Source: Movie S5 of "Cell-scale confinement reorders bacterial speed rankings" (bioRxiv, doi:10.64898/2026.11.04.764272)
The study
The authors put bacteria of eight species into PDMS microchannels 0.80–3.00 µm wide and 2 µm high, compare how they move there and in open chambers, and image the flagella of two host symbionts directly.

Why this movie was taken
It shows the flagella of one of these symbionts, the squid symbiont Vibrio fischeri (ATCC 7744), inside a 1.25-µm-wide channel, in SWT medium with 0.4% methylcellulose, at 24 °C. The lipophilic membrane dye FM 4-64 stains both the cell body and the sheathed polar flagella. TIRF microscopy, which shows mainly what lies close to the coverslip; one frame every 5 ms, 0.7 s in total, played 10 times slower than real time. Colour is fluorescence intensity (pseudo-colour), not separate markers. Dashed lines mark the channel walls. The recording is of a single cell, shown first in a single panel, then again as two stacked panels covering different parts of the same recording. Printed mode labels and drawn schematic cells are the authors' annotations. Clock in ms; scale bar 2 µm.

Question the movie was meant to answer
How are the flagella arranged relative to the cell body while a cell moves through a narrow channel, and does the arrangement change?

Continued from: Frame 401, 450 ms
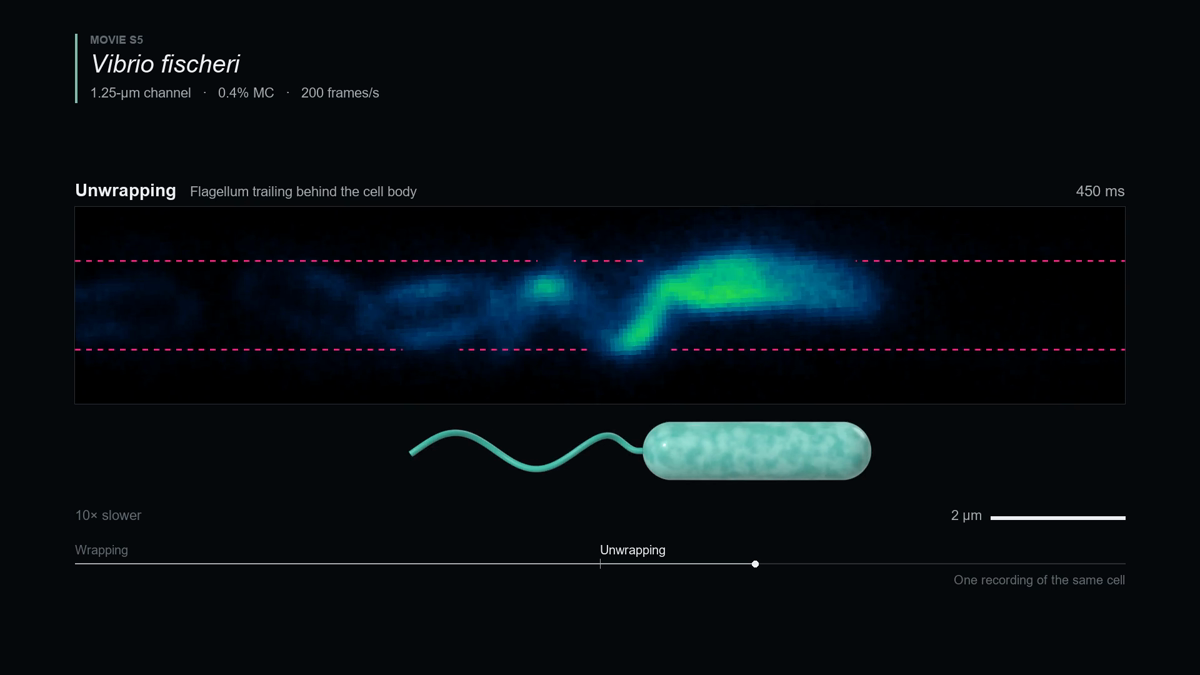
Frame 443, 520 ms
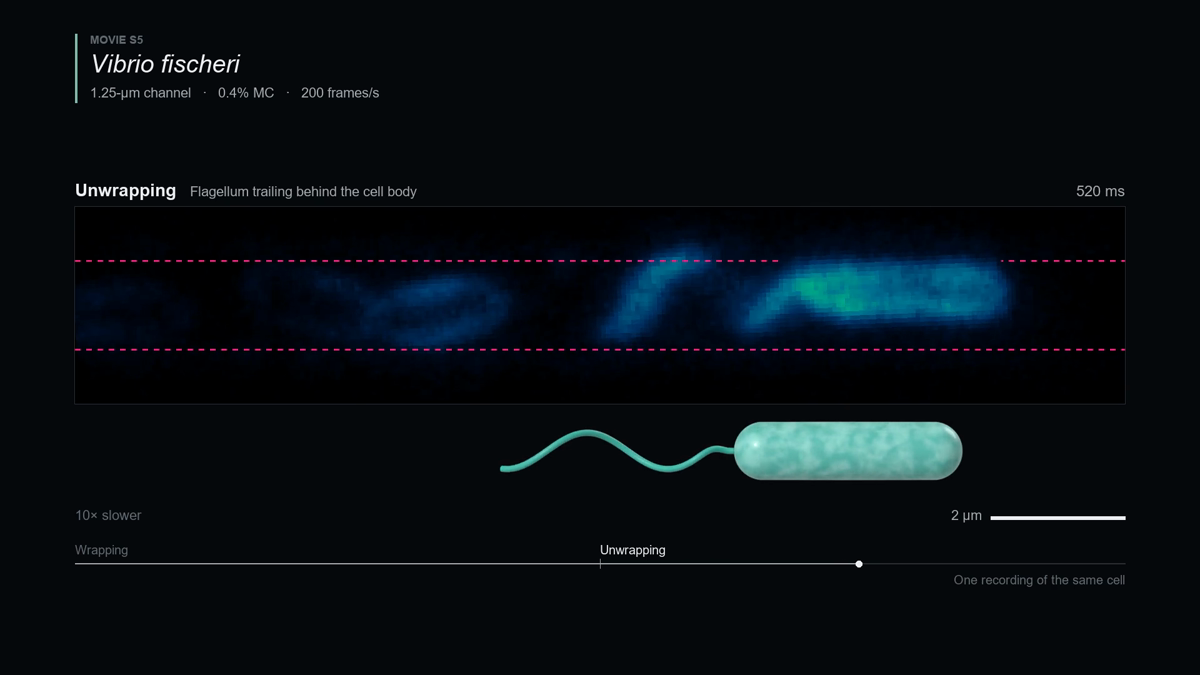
The *V. fischeri* cell stays in its pushing mode: its trailing tuft keeps rotating, and the cell swims on with no pause or switch back to wrapping. It covers about 1.9 µm in 70 ms (near 27 µm/s), similar to its wrapped speed. It seems somewhat faster in the first half, but the dim leading pole makes that uncertain.

FM 4-64 now shows the tuft as separate oblique strands, about 1.7–2 µm apart, all with the same slant, as expected for a helix of fixed handedness in TIRF, which detects mainly its coverslip-facing side. The gaps are therefore probably strands farther from the glass, not breaks. A strand joins the rear pole at 450, 465, 480, 495 and 510 ms; between these moments it moves off rearward while a new stub grows from the pole. The turns thus travel away from the body, as they must in a tuft that pushes, at about one turn per 15 ms (near 65 per second). Three frames per turn is sparse, so a faster true rate is not excluded.

The front half now shows a stained envelope without a crossing band, so it at least is unwrapped; the brighter rear pole may be where the tuft's base overlaps the body. The tuft reaches at least 2.7 µm behind.

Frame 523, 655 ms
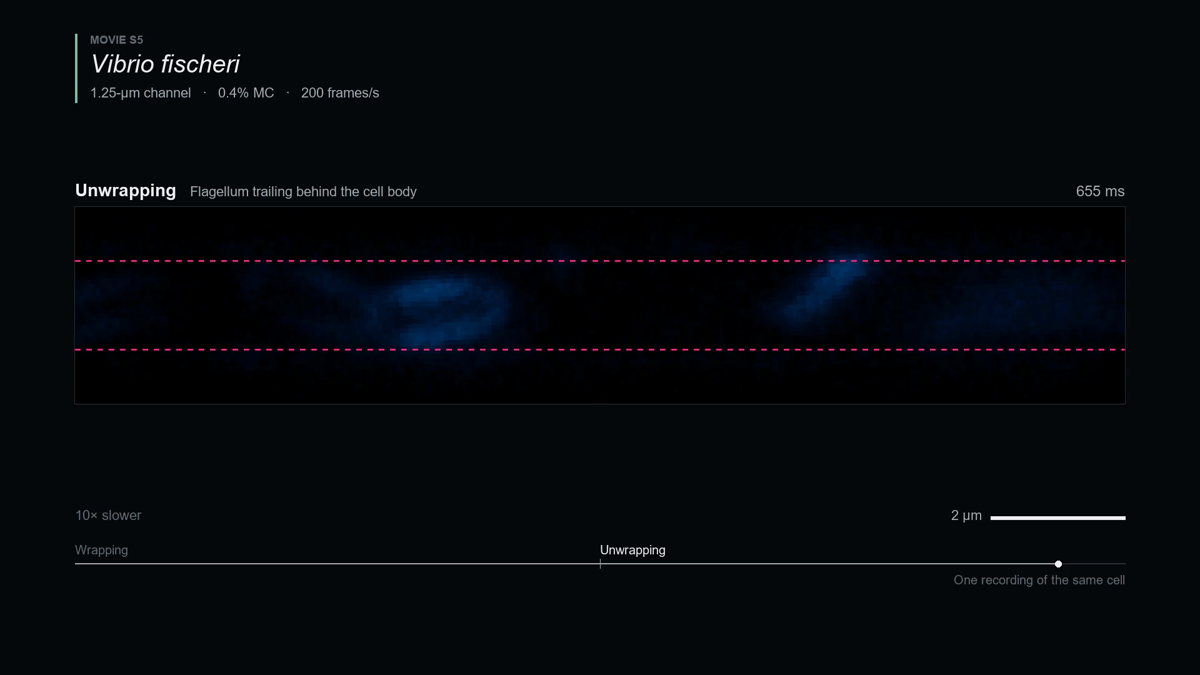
The *V. fischeri* cell keeps pushing itself along with its tuft trailing, and it shows no reversal or rewrapping, but both its swimming and its tuft slow down. It moves about 1.8 µm in the first 90 ms, near 20 µm/s. The tuft joins the rear pole at about 525, 540, 560, 585–590, 615 and 640 ms, so its turns lengthen from roughly 15 to 25 ms. The advance per turn stays near 0.4–0.5 µm, as expected when thrust follows rotation rate. Wall drag or weaker motor output could cause the slowing. Later the front half leaves the imaged region and the body becomes too dim to time reliably.

The tuft still spans the channel, and its bends pass smoothly rearward: from 590 to 615 ms the bend by one wall retreats step by step while the next strand grows from the pole. Separate strands keep the usual slant, supporting rotation of one helix.

FM 4-64 fades much more in the swimmer than in the stationary bystander. The cell was also dim in this same stretch when it entered, so uneven illumination is at least as likely as lift from the coverslip. The gap between the last strand and body is probably flagellum beyond TIRF reach.

Overall, one cell travelled with its tuft apparently wrapped, then trailing. What triggered the switch remains unknown.

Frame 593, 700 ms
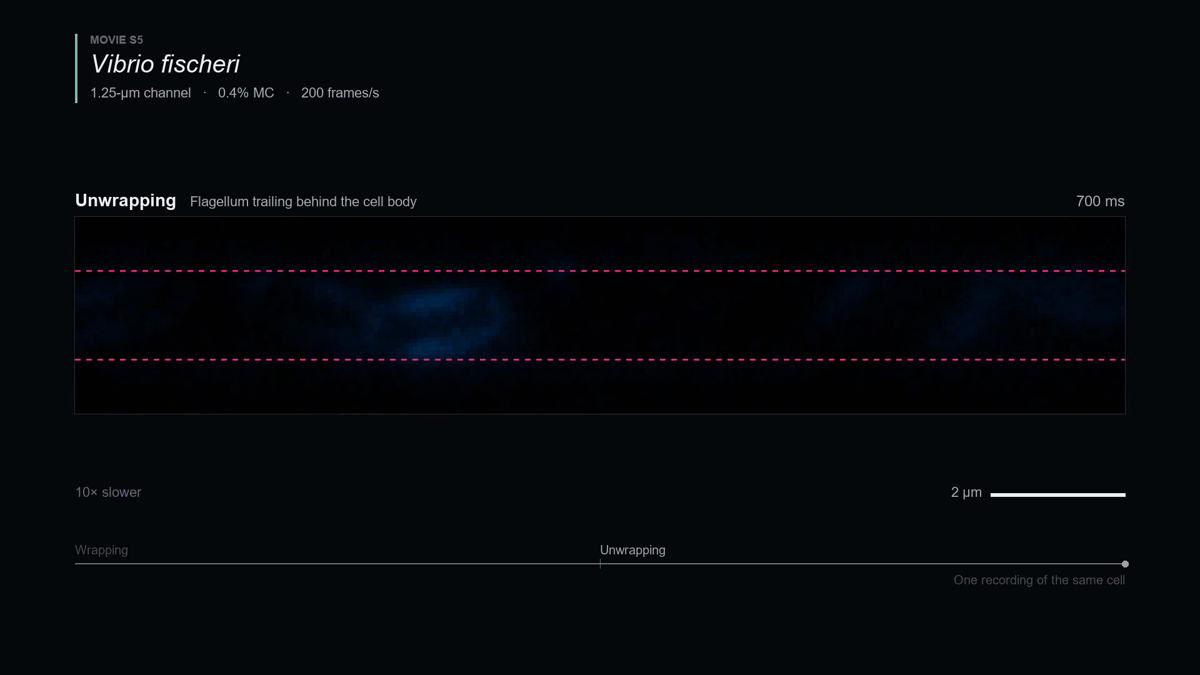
The *V. fischeri* cell keeps pushing with its tuft trailing until the recording ends, with no pause, reversal or rewrapping visible. The tuft is still turning: each strand moves rearward, away from the body, by about 0.4–0.6 µm every 5 ms, and is replaced by a new strand nearer the pole, seen from 665–670 ms and again from about 685 ms. The strand therefore lies farther along the channel at 675 and 690 ms than at 655 ms because another turn has taken its place, not because one strand was carried forward by the cell.

At the end two strands of the same slant lie about 1.7 µm apart. The nearer one rises to the wall and seems to meet the dim rear body where a gap had been, so the flagellum there was probably beyond TIRF reach before. The strands weaken while the bystander hardly changes, probably because the tuft moved away from the coverslip or into weaker illumination; the final dimming, with the clock stopped, is a fade-out.

In this one cell, the arrangement did change: apparently wrapped with the flagellated pole leading at nearly 30 µm/s, then trailing after reversal beside a bystander, at 25–30 and later about 20 µm/s. Motor reversal probably drove the switch, but was not observed directly.

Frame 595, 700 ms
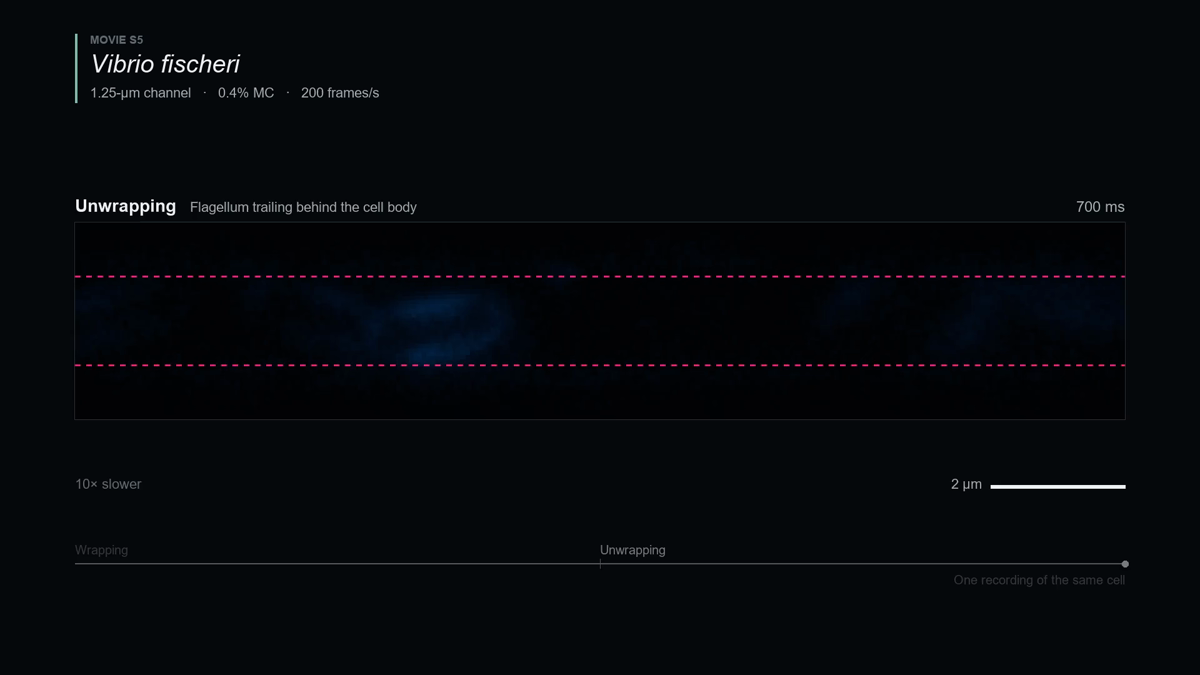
The *V. fischeri* cell does nothing new here: the clock stays at 700 ms and both the trailing strands and the bystander keep their places, so the lower FM 4-64 signal is the fade-out, not bleaching, dye loss or lift from the coverslip.

The held pose still shows the final arrangement. Two oblique strands of the same slant lie behind the dim rear of the body, in the channel the cell has just crossed, as expected for turns of a tuft that pushes from behind. The bystander beside which the cell reversed shows only an envelope rim around a darker interior, without comparable strands in the open channel next to it. The free strands therefore belong to the swimmer's flagella and are probably not a general staining pattern of the channel. One still image adds nothing about motor direction or the trigger for unwrapping.

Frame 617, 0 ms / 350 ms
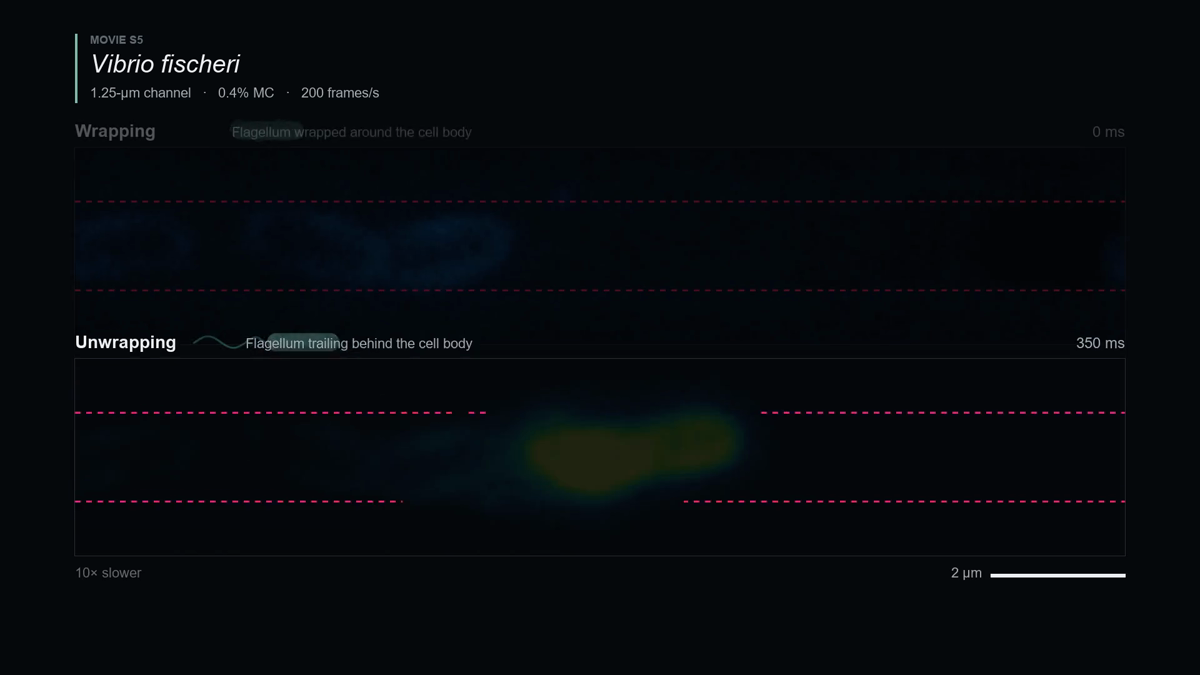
The *V. fischeri* cell does nothing new here: the recording has restarted as two panels, pairing the wrapped run at 0 ms with the switch at 350 ms, so the two signals are different moments of one cell.

The pairing measures the wrapped run as a whole. At 0 ms the swimmer's leading pole is a faint stained patch just entering at the far end. By 350 ms that pole lies at the edge of the nearest bystander, about 8.7 µm further on, averaging roughly 25 µm/s including the final slowing and stall.

At 350 ms no long filament projects from either pole, so most of the tuft is probably still wrapped just before it comes off. FM 4-64 is broadest and strongest in the half beside the bystander, the end from which the tuft later emerged. Flagella gathered there could explain this, but so could a body tilted toward the coverslip. The motors' direction remains unseen.

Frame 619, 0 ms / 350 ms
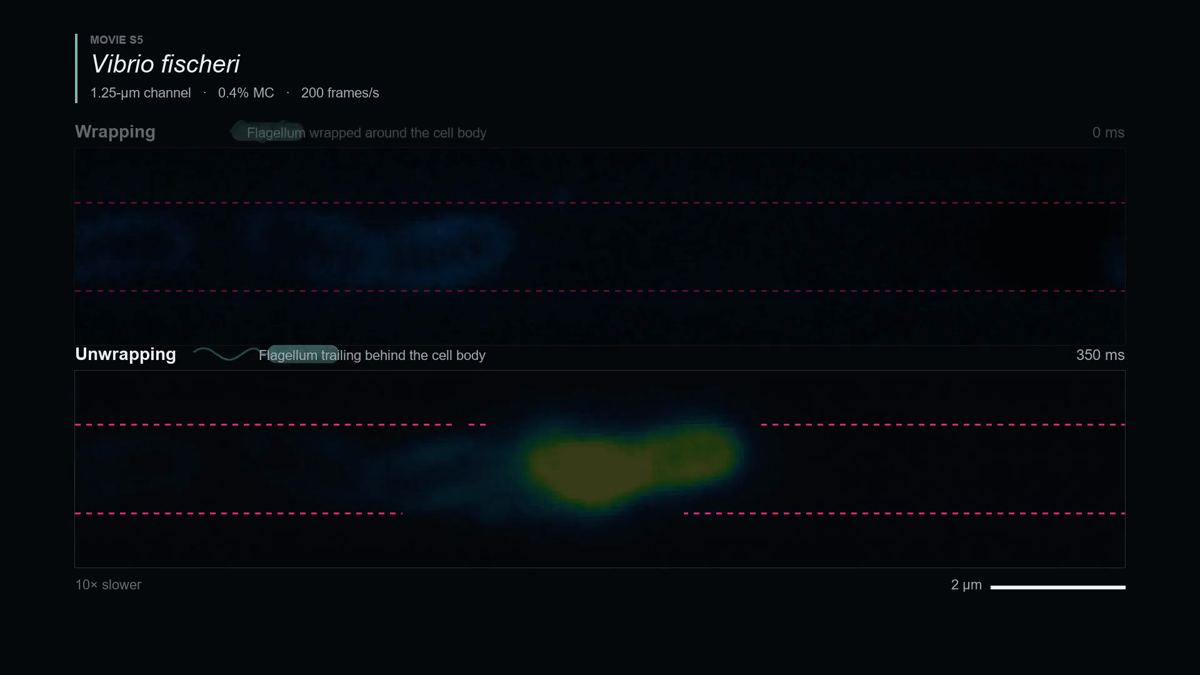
The *V. fischeri* cell does nothing new here: the clocks stay at 0 and 350 ms and every envelope keeps its place, so the rising FM 4-64 signal is the panels fading in, not dye uptake or movement toward the coverslip.

The paired moments do say something about the encounter before the switch. The nearest bystander occupies the same stretch of channel in both, although by 350 ms the swimmer's flagellated pole lies against its edge or within a fraction of a micrometre of it. The swimmer therefore did not push it along measurably; the bystander is probably attached or wedged, and so an effective obstacle. That keeps contact plausible as a trigger for reversal, but a spontaneous motor switch at that spot would look the same. The broad signal in the half beside the bystander still hides any individual turns, so how much of the tuft remains wrapped cannot be judged.

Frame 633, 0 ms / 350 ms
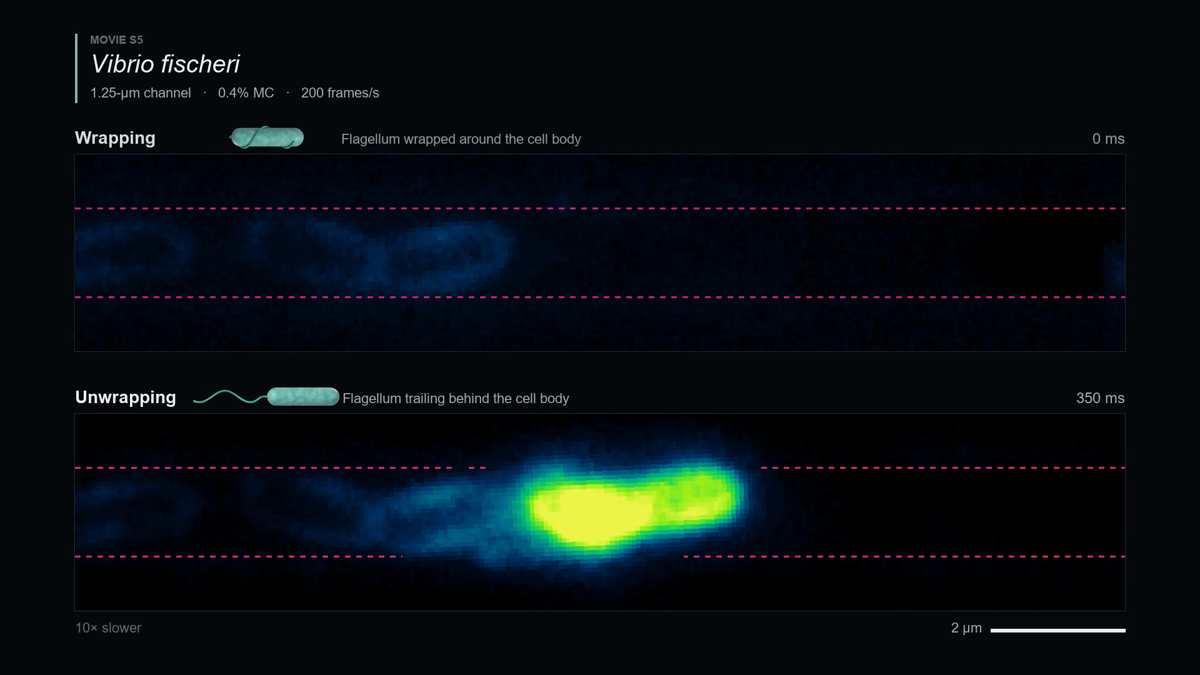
The *V. fischeri* cell does nothing new here: both clocks are still held at 0 and 350 ms and no envelope moves, so the rising FM 4-64 signal is the end of the fade-in.

At full contrast, the held pose at 350 ms suggests where the tuft is just before the switch. The half away from the bystander shows an envelope rim around a slightly darker interior, whereas the half beside it is saturated and looks wider. That would fit flagella gathered around the pole that had been leading, although tilt toward the coverslip and glare could also widen it.

A faint stained patch also lies between that pole and the wall, beside the bystander's end, where nothing comparable is seen at 0 ms. It may be the first flagellum coming off the body, but in one held frame it could equally be glare or out-of-focus envelope. Whether it lengthens once the clock runs should decide.

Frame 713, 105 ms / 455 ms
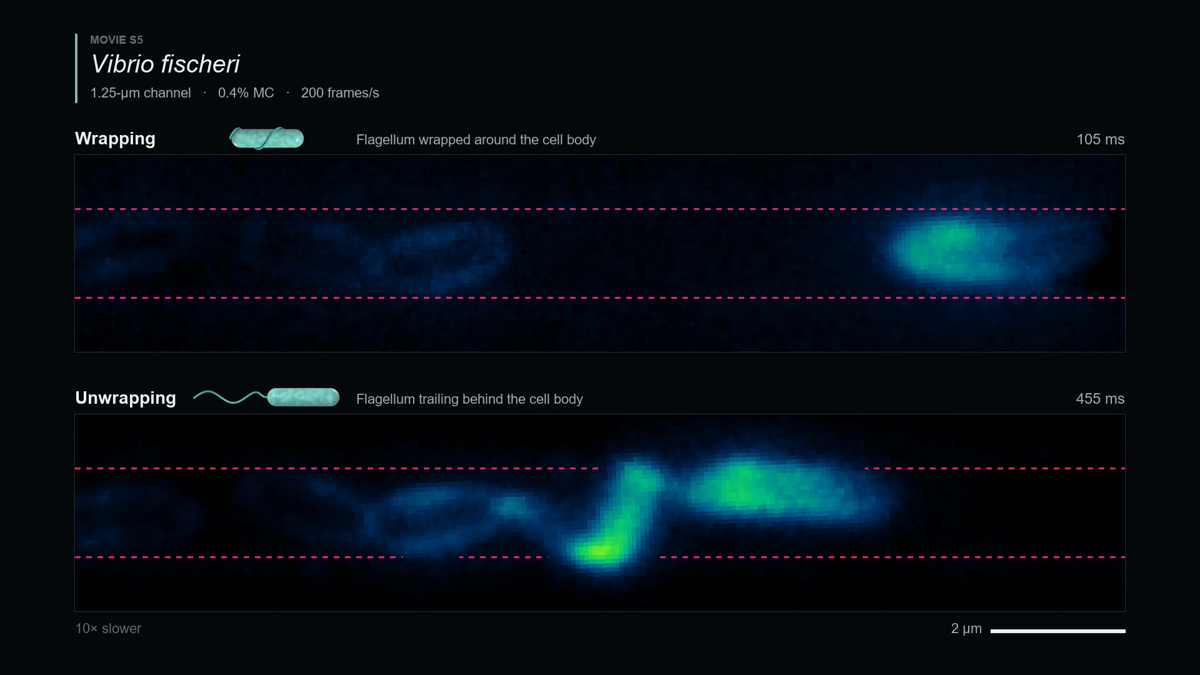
The *V. fischeri* cell replays its two modes together, and the pairing ties its swimming to where its flagella are. While apparently wrapped, it covers about 3.2 µm in 105 ms (near 30 µm/s), with no free filament. Over the same time from 350 ms it makes only about 2 µm, because it moves just 0.3 µm or so until about 400 ms and then reaches roughly 30 µm/s. At this scale inertia is negligible, so the slow start suggests that thrust builds only as the tuft leaves the body and turns freely; easing contact with the bystander could add.

The faint patch present beside the flagellated pole at 350 ms spreads along the wall, forms a stub by 375 ms and a kinked process that reaches the wall by 385–390 ms. It lengthens at each step, so it was probably the first flagella leaving the pole. From 405 ms the bends of the tuft travel rearward, first slowly and then about every 15 ms. By 455 ms the tuft spans the channel and trails at least 2.5 µm, reaching the unmoved bystander. FM 4-64 falls in the flagellated half as the tuft emerges, as expected if turns leave the body, although general dimming contributes.

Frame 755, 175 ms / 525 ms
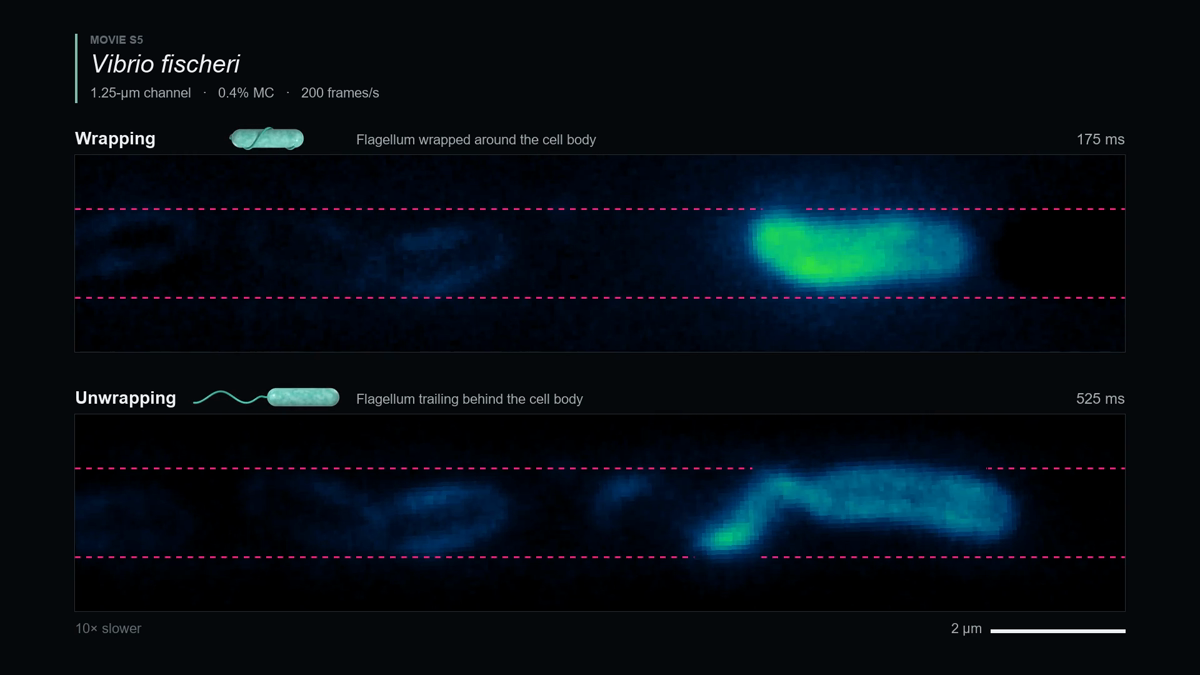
The *V. fischeri* cell is steadily driven by its flagella in both modes. While apparently wrapped, it advances about 2.0 µm in 70 ms (near 29 µm/s). With the tuft trailing, it covers about 1.8 µm, slowing from roughly 29 to 20 µm/s halfway, probably from drag or weaker thrust.

The trailing tuft repeats one cycle about every 15 ms. A strand joins the rear pole at 465, 480, 495, 510 and 525 ms; in the next frame it stands apart, farther back, and then a new stub grows from the pole to become the next joined strand. A helix that pushes must send its turns away from the body, and this order shows just that. With three frames per turn the direction is not proved by these frames alone, since a faster backward-running pattern could look the same, but it agrees with the way the cell swims.

The body's bend also flips during pushing, sagging at 515 ms and arching at 525 ms, consistent with counter-rotation. At 490 ms a strand appears to continue as an oblique band over the rear half, so a short overlap or residual turn may remain there.

